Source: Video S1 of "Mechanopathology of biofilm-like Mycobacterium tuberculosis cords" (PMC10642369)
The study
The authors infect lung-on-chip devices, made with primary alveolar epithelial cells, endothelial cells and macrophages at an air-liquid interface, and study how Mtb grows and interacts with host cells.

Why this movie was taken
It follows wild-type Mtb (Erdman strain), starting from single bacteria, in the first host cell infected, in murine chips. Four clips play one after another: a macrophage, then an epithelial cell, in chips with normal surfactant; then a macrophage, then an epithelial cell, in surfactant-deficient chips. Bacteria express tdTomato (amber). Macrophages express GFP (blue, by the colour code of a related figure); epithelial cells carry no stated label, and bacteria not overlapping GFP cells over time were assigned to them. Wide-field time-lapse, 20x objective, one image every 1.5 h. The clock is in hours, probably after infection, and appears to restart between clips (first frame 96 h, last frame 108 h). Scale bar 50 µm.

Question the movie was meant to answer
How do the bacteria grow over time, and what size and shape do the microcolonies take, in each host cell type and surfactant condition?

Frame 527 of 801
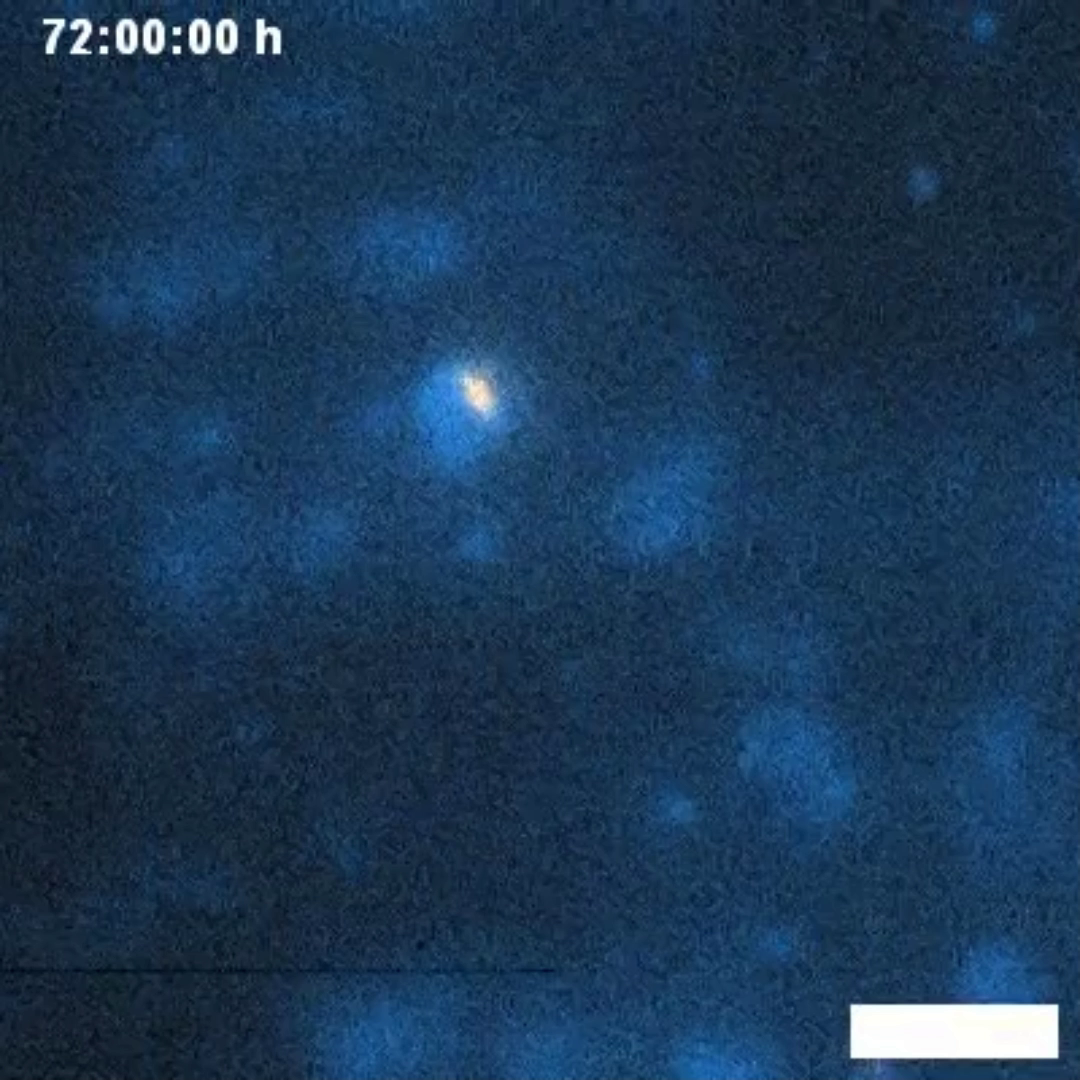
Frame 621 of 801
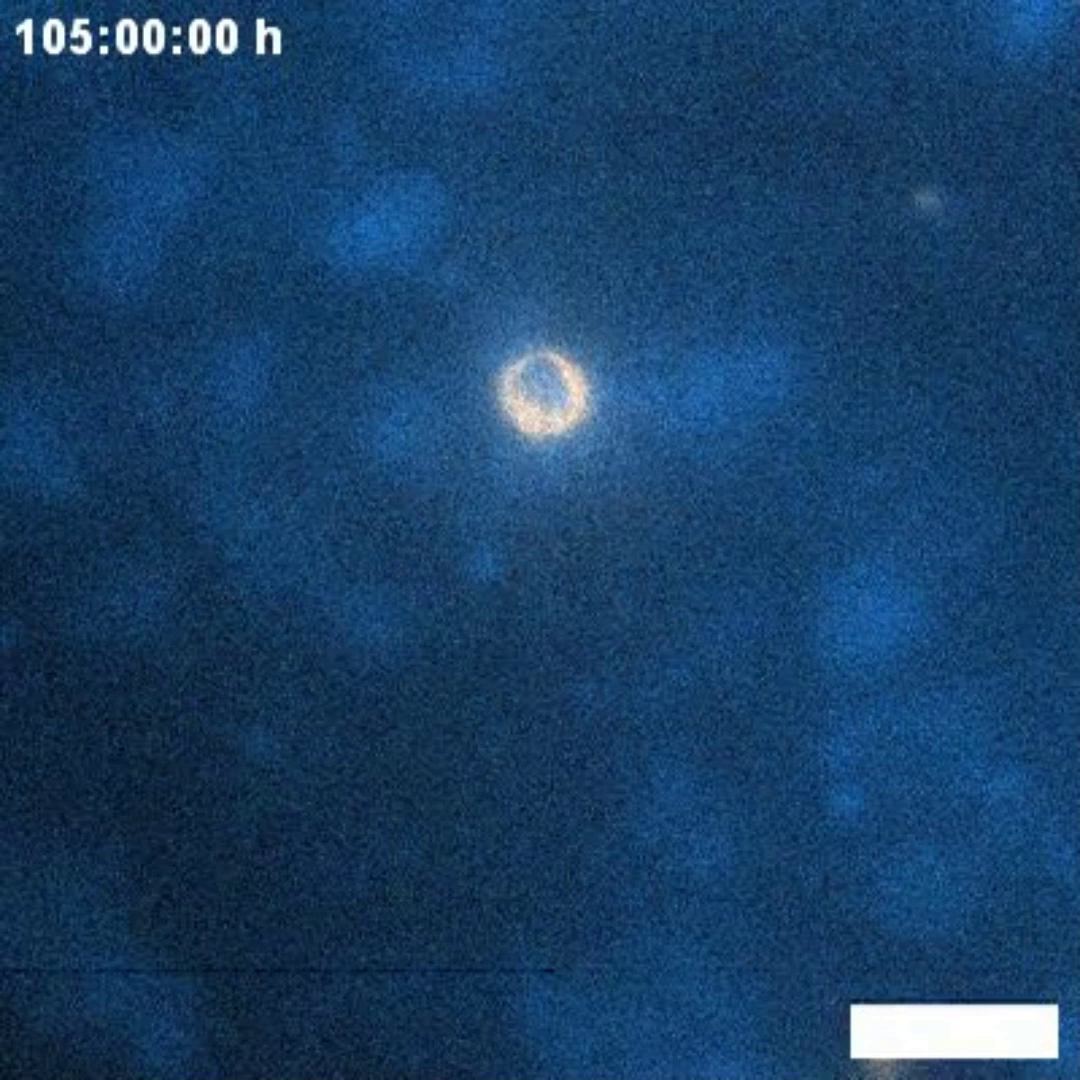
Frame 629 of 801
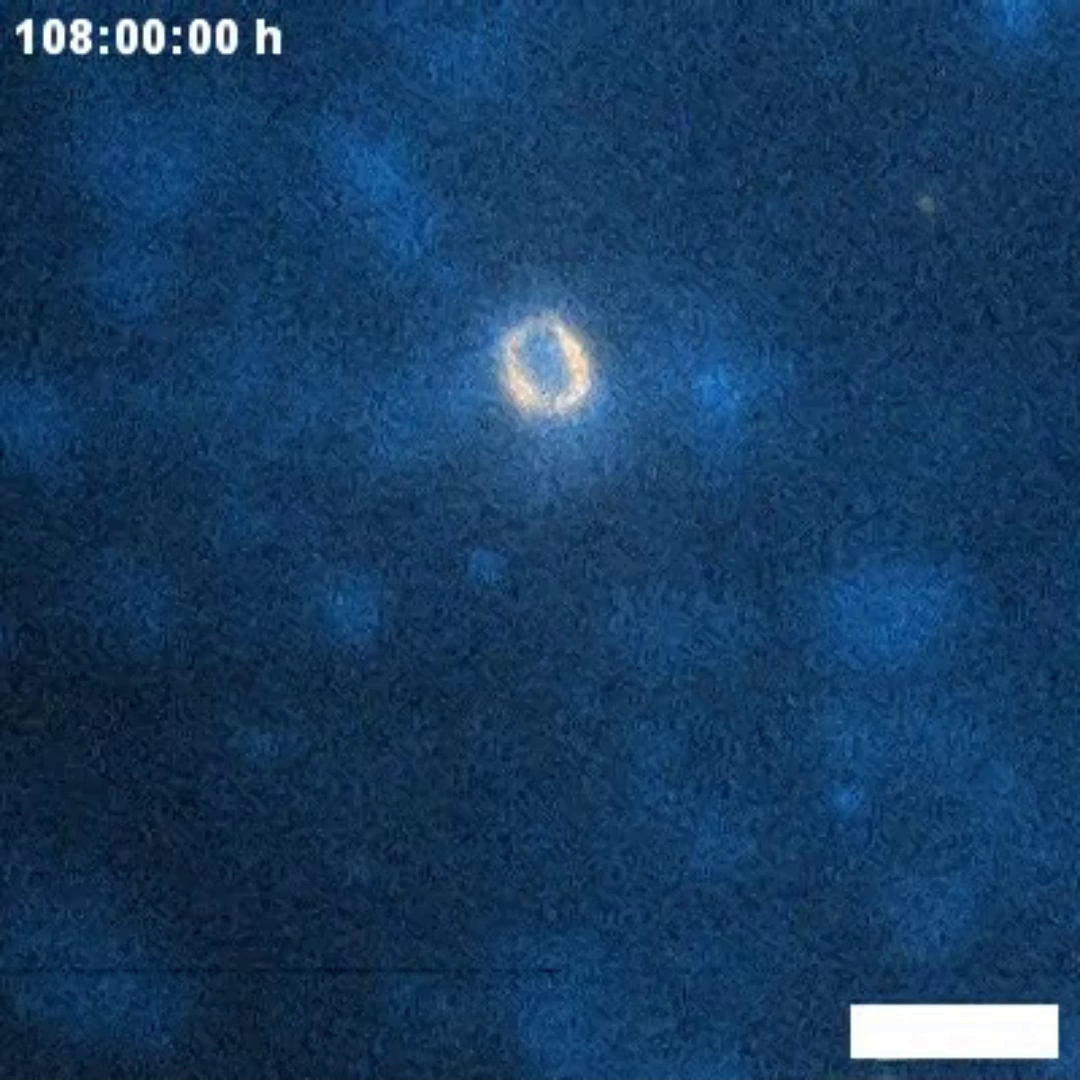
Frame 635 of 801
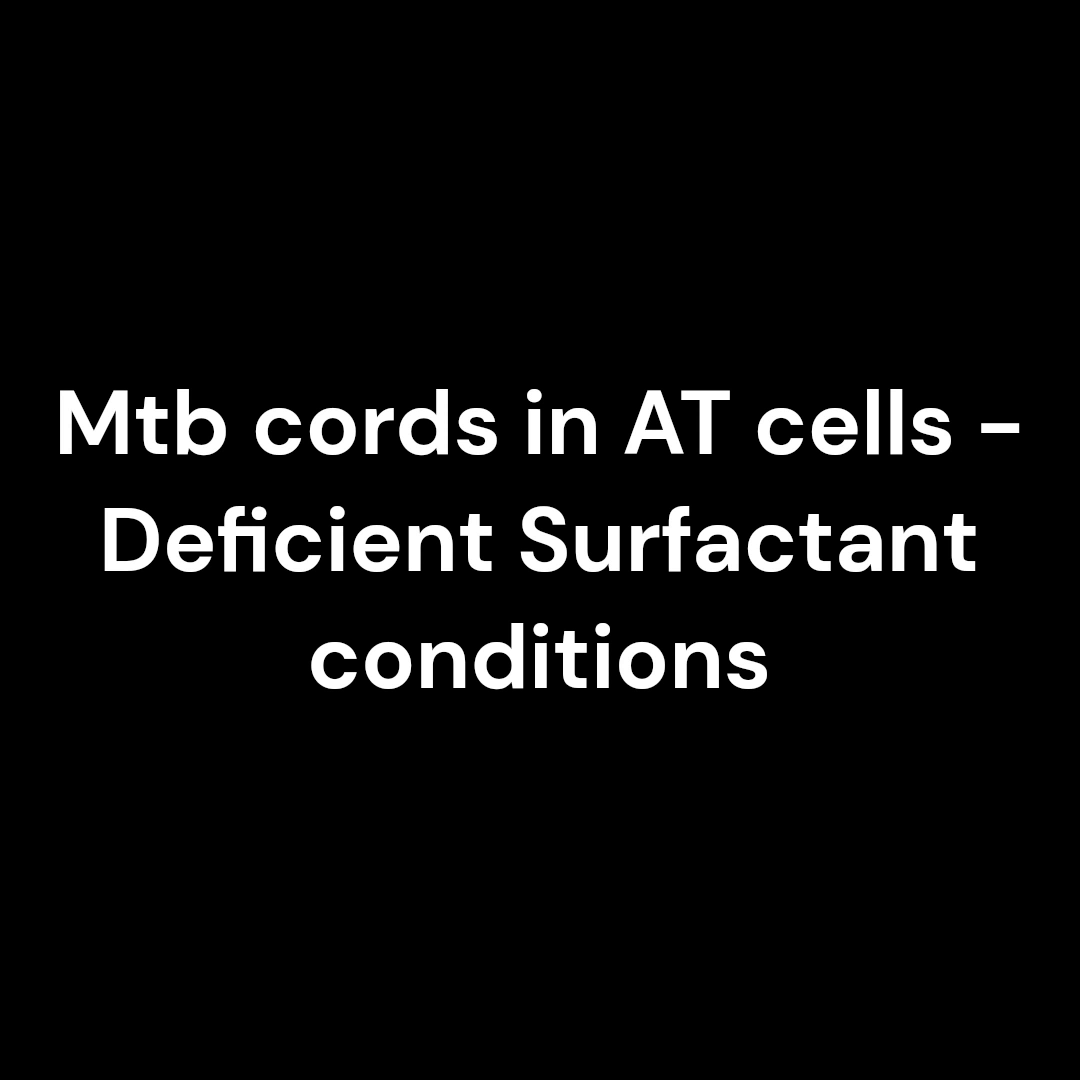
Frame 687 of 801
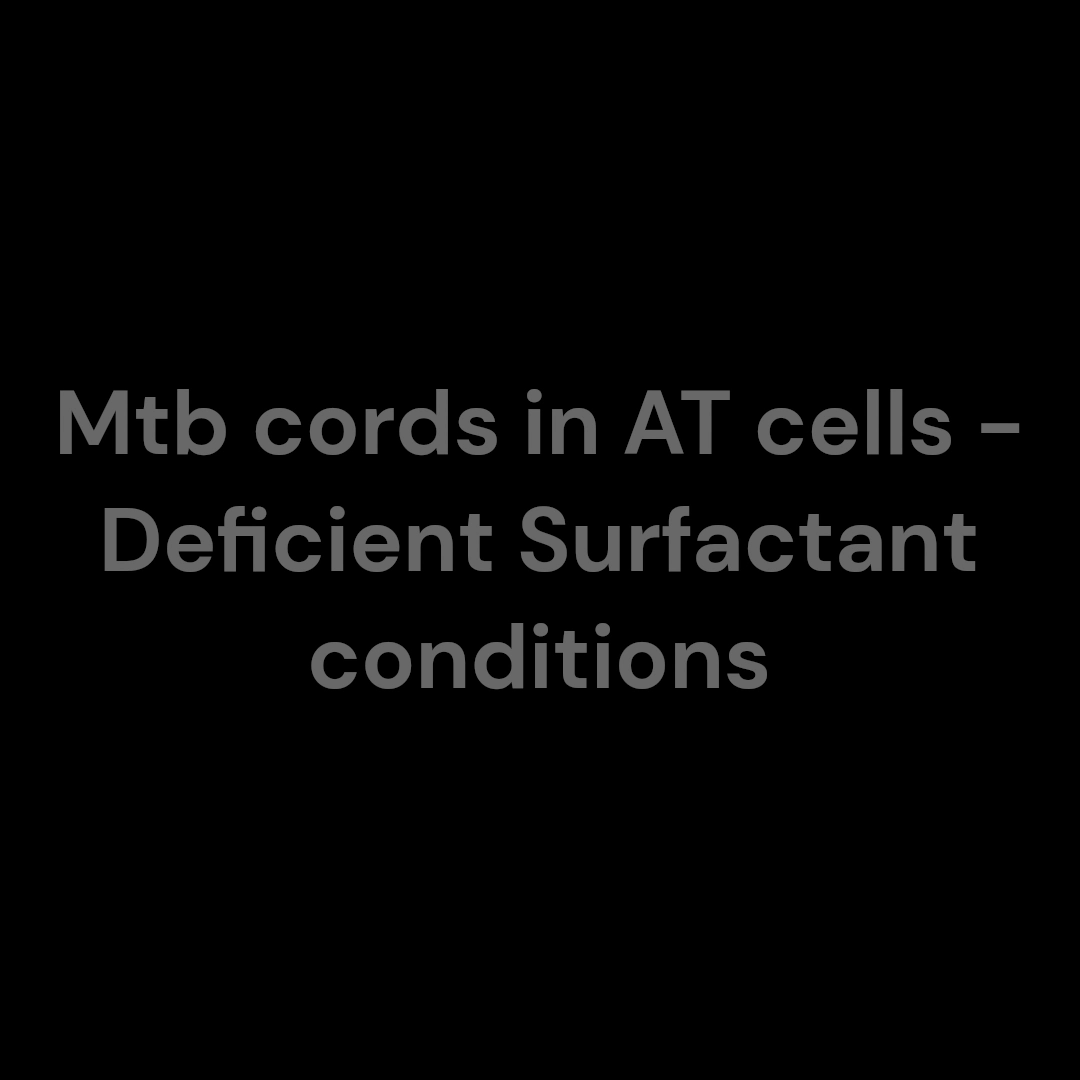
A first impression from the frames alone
The ring keeps and widens a bacteria-poor core, while the probable epithelial cord fills its hollow. Frames: the macrophage cord closes into a ring at 105 h and its hole is wider at 108 h. The last cord passes through a similar C shape, but its hollow is almost filled by 105 h. Inference: something in the macrophage may keep bacteria out of the ring's core. The hole is roughly the size expected for a nucleus or large vacuole, so growing bacteria could encircle and squeeze the nucleus. Bundle stiffness or the larger starting mass of the last cord could also explain the difference.

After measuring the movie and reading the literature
Bacterial cord closes into a widening hollow ring
In one infected macrophage a tuberculosis cord curls, closes into a ring and widens as it lengthens, while one cord assigned to an epithelial cell thickens until its hollow fills; what sits inside the ring, and why the two differ, is untested.

What cannot be tested comes first: this movie has no nuclear or membrane label and 10 um depth steps, so the ring's core cannot be identified or proved empty, and one cord of each kind cannot show a host-cell difference.

What is seen holds up. One of two macrophage cords curves, forms a C and closes near 102 h. Over 30 analysis settings its ridge lengthens in every step, 42.2 to 56.3 um by 108 h, and the enclosed area rises from 138 to 246 um2, at steady wall thickness from 103.5 h. Closure is shown at the 50% threshold in five of five images, but not at 30% or 60%, because glow fills the hole or a weaker stretch of wall drops out. The core is dim enough to fit an empty blurred ring in most images, less well at 105 h.

One of two cords assigned to epithelial cells thickens while its length stays near 24-30 um, and its bay fills by 105 h. At the ring's final area its bay was still open. Size therefore confounds the comparison, although at equal area the ring cord is already longer and thinner.

What the core holds is inferred. It is bluer than even the brightest outside sector in seven of seven images from 99 h, but in none of four earlier ones. The hollow faces the GFP side in five of six C-shaped images. Host material inside is likelier than not; a nucleus is possible. Against a nucleus being required, Fig S4L shows a lung ring with a dark core. Squeezing in the plane is not supported, because the enclosed area grows. The simplest account is a cord that closes round host material and lengthens as a hoop.

No other clip or movie gives a clean second ring. A colony in Video S2 has a bluish notch while its macrophage keeps GFP, which is only suggestive.

The paper prints these cords in Fig S1B, states that only wild-type cords envelop nuclei of CD45+ cells, and pictures rings in Figs S2E and S4L. Cords also curve past and indent epithelial nuclei. Widening and the hollow-against-filled contrast are not mentioned in the passages read. The idea is therefore the paper's own; a single-cell sequence of a loosening ring is what remains. The stamped clock may be wrong: figure labels fit about 2 h per image.

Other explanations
1. Hoop growth of a stiff bundle with no core needed (about 25% as sole cause). For: 103.5 to 108 h perimeter +26%, integrated red +24%, wall width steady; Fig S4L ring with dark core. Against: facing angle 5 of 6 and blue core 7 of 7 from 99 h. Needed and missing: cell-free rings. Integrated red is from display-scaled pixels, dips between 105 and 106.5 h and at 97.5 h, so the match is soft.
2. Vacuole (about 10%). Against: core not GFP-poor. Glow weakens this; no membrane label.
3. Cord lining the cell edge, core = cytoplasm plus nucleus (about 25%, overlaps the main reading). Not separable here.
4. Size rather than host type explains hollow against filled (about 60% contributes). For: 125 against 84 um2 at 72 h; filling only beyond the ring's final size. Against as full account: at matched area the two already differ, about 26 x 10.7 um against about 57 x 7.7 um (the 57 um comes from a skeleton, 56 um by ridge trace), but n = 1 each.
5. Blur or focus artefact: below 5% for the ring (5 successive images and Fig S1B). It may aid the epithelial filling, as one lobe is dim and blurred before merging.

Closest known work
Nearest, opened: PMC10642369 (the source). Same: wild-type cords envelop and compress nuclei; ring-shaped cords are pictured in fixed lung (Figs S2E, S4L). Left as new: only the live sequence, in one cell, of closure followed by widening at steady wall thickness.
PMC7735758 (opened in part): same chip, growth rates by time-lapse; passages read do not mention rings; figures not viewed.
PMC5795283 (opened in part): cytosolic Mtb in lymphatic endothelial cells; no rings in passages read.
PMC5483443 (abstract only): cords and macrophage extracellular traps.
Six searches returned no expanding intracellular ring of mycobacteria; a limited search.

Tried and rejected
Thresholded hole area as the main measure: enclosed at 50% but not at 30% or 60%; my earlier wording 'closed in most thresholds' was wrong. Skeleton length after closure has spurs (62.6 um at 106.5 h); ridge perimeter used. Maximum inscribed width at low threshold merges ring and hole. Integrated red as true mass: peaks sit near the display ceiling. Average-outside test for core GFP alone: too lenient, so the brightest-sector test was added and it failed in 4 of 4 early images. At 102 and 103.5 h the matched-red test had at most one usable outside sector. 'Larger start explains everything': not a full account at matched area, but n = 1 each.

